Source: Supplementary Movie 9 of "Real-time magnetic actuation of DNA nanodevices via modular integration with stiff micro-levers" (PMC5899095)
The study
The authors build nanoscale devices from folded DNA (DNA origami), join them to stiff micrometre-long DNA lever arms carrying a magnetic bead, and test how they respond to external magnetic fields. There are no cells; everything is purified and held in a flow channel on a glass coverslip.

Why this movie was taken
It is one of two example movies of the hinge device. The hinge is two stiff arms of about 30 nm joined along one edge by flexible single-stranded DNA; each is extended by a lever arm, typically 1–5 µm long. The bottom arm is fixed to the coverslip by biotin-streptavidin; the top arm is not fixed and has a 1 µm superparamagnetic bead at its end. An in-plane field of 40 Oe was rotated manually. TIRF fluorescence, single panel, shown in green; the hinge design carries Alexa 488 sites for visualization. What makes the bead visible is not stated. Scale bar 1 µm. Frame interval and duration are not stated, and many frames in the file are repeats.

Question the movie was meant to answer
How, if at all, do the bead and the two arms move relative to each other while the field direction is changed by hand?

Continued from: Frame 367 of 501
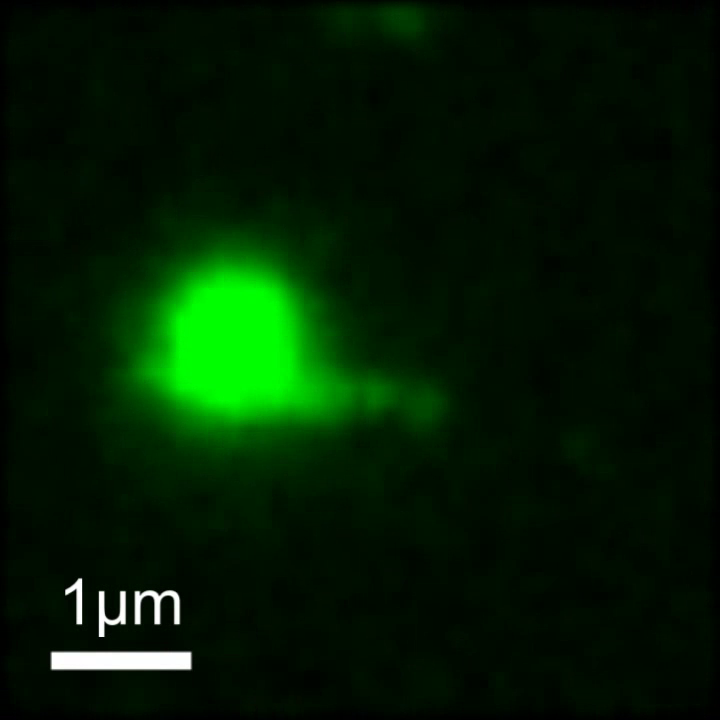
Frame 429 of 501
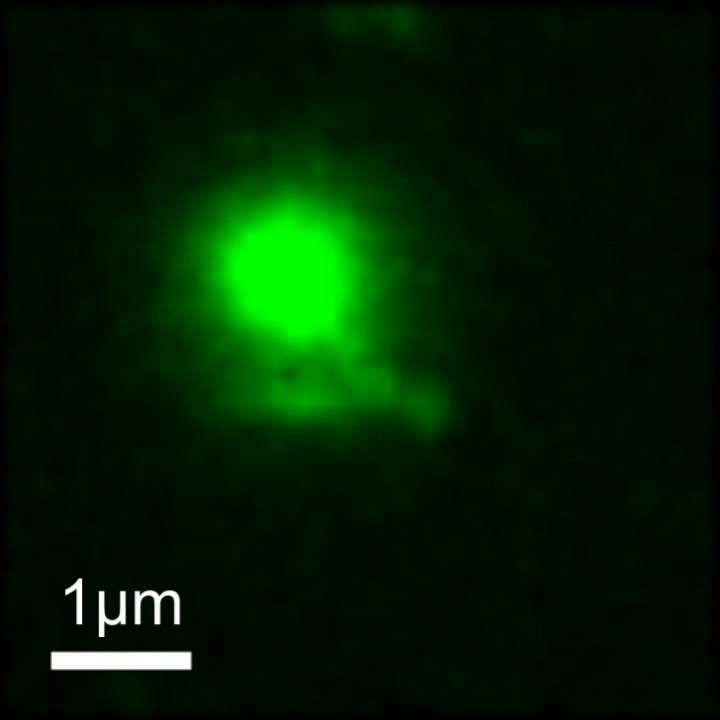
The hinge rests folded, then reopens for the second time: the free arm swings from about 20° to roughly 50° from the bottom arm, back near its frame 343 opening. For most of the interval it stays folded, wavering by only a degree or two, probably thermally, while drifting slowly open from about 20° to 30°. It then opens clearly, with its largest advance, about 12°, first and smaller ones after, carrying the bead about 0.65 µm in all. The bead stays about 1.15-1.2 µm from the joint, so rotation is still about the same vertex.

The two folds were held at similar angles, about 15-25° in the first and 20-30° here. That could reflect a soft limit in the joint, but a field held at a similar direction both times would do the same. Continuous reopening argues against the arm sticking; the hand probably turned the field back, though its direction is not shown.

The bead's taper points down the neck again, restoring the evidence for stiff coupling. The neck and bottom arm separate into a V with a dark gap, and the bottom arm and the short piece beyond the joint hold their places.

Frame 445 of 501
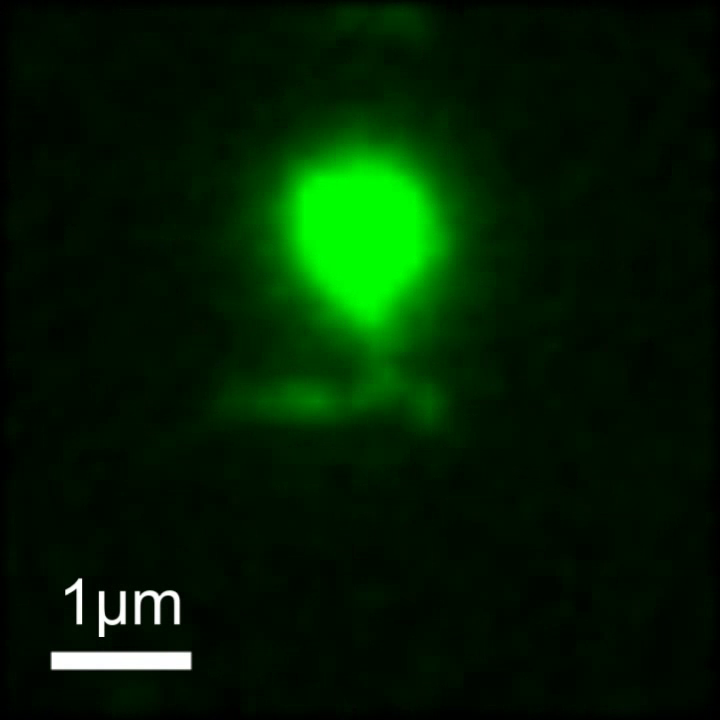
The hinge continues its second reopening: the free arm swings from about 54° to nearly a right angle with the bottom arm, close to its opening at frame 195. The bead first advances by a few degrees and pauses with only slight wavering. It then makes one swing of roughly 17° before slowing, having travelled about 0.6 µm in all. This uneven progress probably reflects the hand-turned field, although brief sticking followed by release could look similar; field direction is not shown.

The bead stays about 1.15 µm from the joint, and its taper and the thin neck turn upright together, again supporting stiff coupling. The neck still meets the filament at the same inboard point, so the hinge retraces this range about one vertex after a second tight fold, with no sign of lasting damage.

The bottom arm holds its position. The short piece beyond the joint barely shifts through 30° of opening, which again argues against a rigid link to the top arm.

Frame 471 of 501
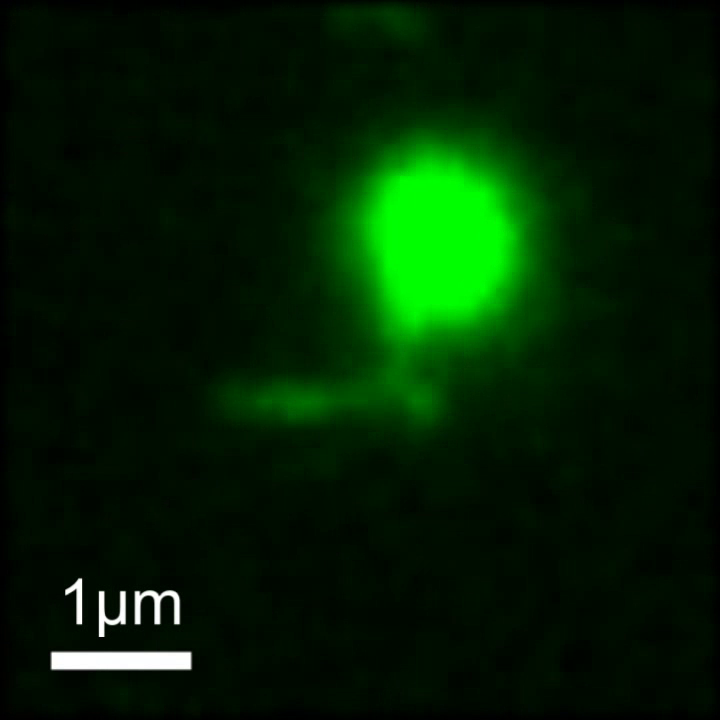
The hinge opens past a right angle for the second time on a reopening stroke: the free arm swings from about 84° to roughly 110°, close to its starting opening and to frame 235. The bead moves about 0.55 µm over the joint toward the side of the short piece. It edges forward, makes its largest advance through the right angle to about 100°, hovers there with a slight pullback no larger than its usual jitter, then opens again.

At the previous opening the arm lingered near the right angle, but here it passes straight through and pauses further on. Because the pauses do not recur at one angle, they more likely reflect the hand-turned field than a preferred angle of the joint, though field direction is not shown.

The bead stays about 1.2 µm from the joint, and its blunter taper still turns to face it, as stiff coupling requires. The bottom arm and the short piece hold their places.

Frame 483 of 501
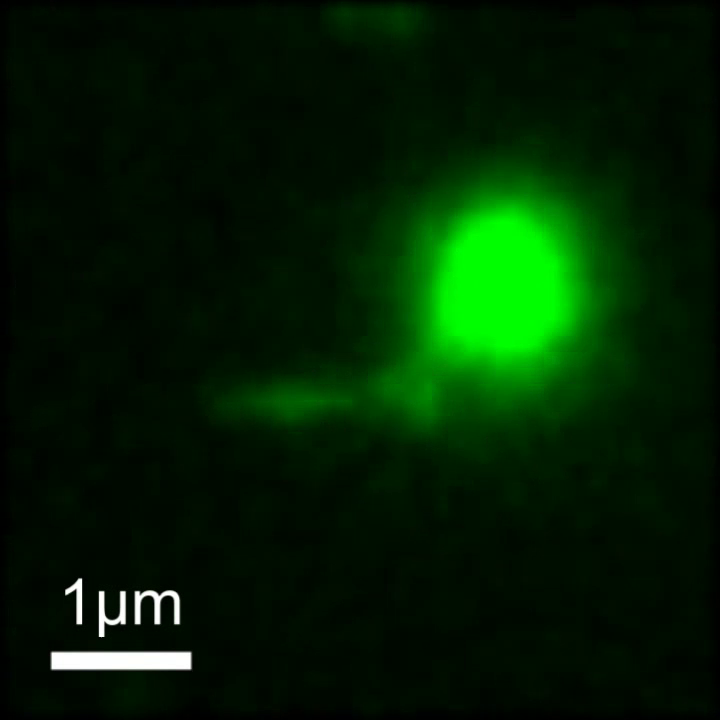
The hinge opens wide again, as the free arm swings from about 110° to roughly 138° from the bottom arm, back near its frame 249 opening. The bead advances about 7°, then stays put through what look partly like repeated images. It moves on a few degrees and makes its largest advance, about 14°, at the end, travelling some 0.55 µm outward and down toward the extension of the bottom arm's axis. These advances all run one way and exceed the usual jitter, so a continued turn of the hand-held field probably drives them, though field direction is not shown.

The bead stays about 1.15 µm from the joint. Its taper turns with it at first, then becomes indistinct near the end, as it did near this angle at frame 249. That recurrence makes an angle-dependent cause, such as lever tilt or a change in how the bead presents itself, likelier than random blur, but again weakens the evidence for stiff coupling here.

The bottom arm's far part holds its place. The short piece looks slightly steeper, but glare and haze near the joint make this uncertain.

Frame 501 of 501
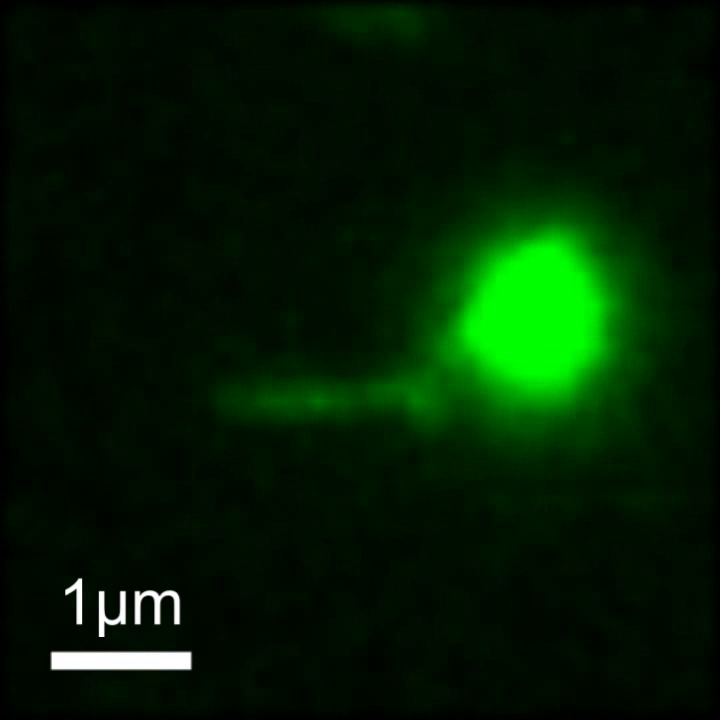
The hinge opens once more, from about 140° to roughly 154°, so the movie ends with it wide open but short of the near-straight angle around frame 69. Almost all the opening comes at once. The free arm then drifts back by some 8-10°, hovers, and reopens by a similar amount. The first swing probably follows the hand-turned field. The smaller back-and-forth could be thermal wavering of the compliant joint or a slight hand correction.

The bead stays about 1.2 µm from the joint, and the neck reappears, slanting from the bead to the joint. The bead's far side also becomes pointed for a while, so its outline alone is a weak guide to coupling. The bottom arm holds its place.

Over the whole movie, bead and top arm swing repeatedly between tight folding and wide opening about one vertex, with no visible lasting damage. Because field direction is never shown, how closely the hinge angle tracks it remains unmeasured here.

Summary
The hinge turns magnetic torque into rotation of a DNA joint. Its surface-bound bottom arm stays put, while the free top arm and its bead swing about one vertex, about 0.4 µm inboard of the filament's tip. Single-stranded DNA at that vertex should bend at little elastic cost. The bead's path fits one circle of about 1.15 µm radius with only about 0.03 µm scatter, centred within 0.1 µm of the bottom arm's axis.

The opening angle began near 115° (frame 1), widened to about 145° (frame 37), then reached straight and reversed before frame 69. The hinge folded through a right angle to about 20° (frame 99), briefly touching about 10° soon after. It reopened to about 55° (frame 159), 110° (frame 235) and 140–150° (frames 249–303). A second fold reached about 20° (frame 367) and a second reopening ended near 150° (frame 501). Wavering of about 1–3° around held angles is probably thermal. Two full cycles left no visible damage. The frame interval is unknown, so speeds cannot be given.

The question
The movie answers this partly. It clearly shows that the bead and top arm swing relative to a stationary bottom arm, reversibly and over roughly 170°, from straight (between frames 37 and 69) to nearly folded (soon after frame 99, and again to 20° at frame 367). The constant bead-to-joint distance shows rotation rather than sliding. The bead's taper and neck usually turn together (frames 75, 87, 195, 343), which supports stiff coupling of bead and lever, though the taper is unreliable near 140° and when tightly folded. The movie does not show field direction, so driving by the hand-turned field is inferred from large, one-directional, reversible swings. Lag and tracking accuracy cannot be measured. A review of this work gives an angular control of about ±8° for the lever system [PMC9494703].

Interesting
First, both folds were held at similar small angles, about 15–25° and 20–30°. In Supplementary Movie 10 what looks like the same hinge is also held closed near 20°. A soft limit of this joint is possible, but so is a similar field direction each time. Bead overlapping arm is an unlikely cause, because in Supplementary Movie 8 another hinge's bead swings right over its bottom arm. Confidence is low. Recording field angle while turning past this point would test it.

Second, a short piece extends beyond the joint, often slanted off the bottom arm's axis, and does not measurably follow the top arm. No such piece is evident in the hinge of Supplementary Movie 8. It may be a mis-joined or overhanging lever segment. I am fairly sure it exists but unsure what it is. Labelling each lever differently would identify it.

Third, the bead's taper blurred near 140° on both reopenings (frames 249, 483), yet was clear again near straight (frames 45–57). The lever may tilt out of plane at some angles, or the bead's image may simply change with its orientation. Confidence is low. Three-dimensional bead tracking, with lever and joint labelled separately, would distinguish these.

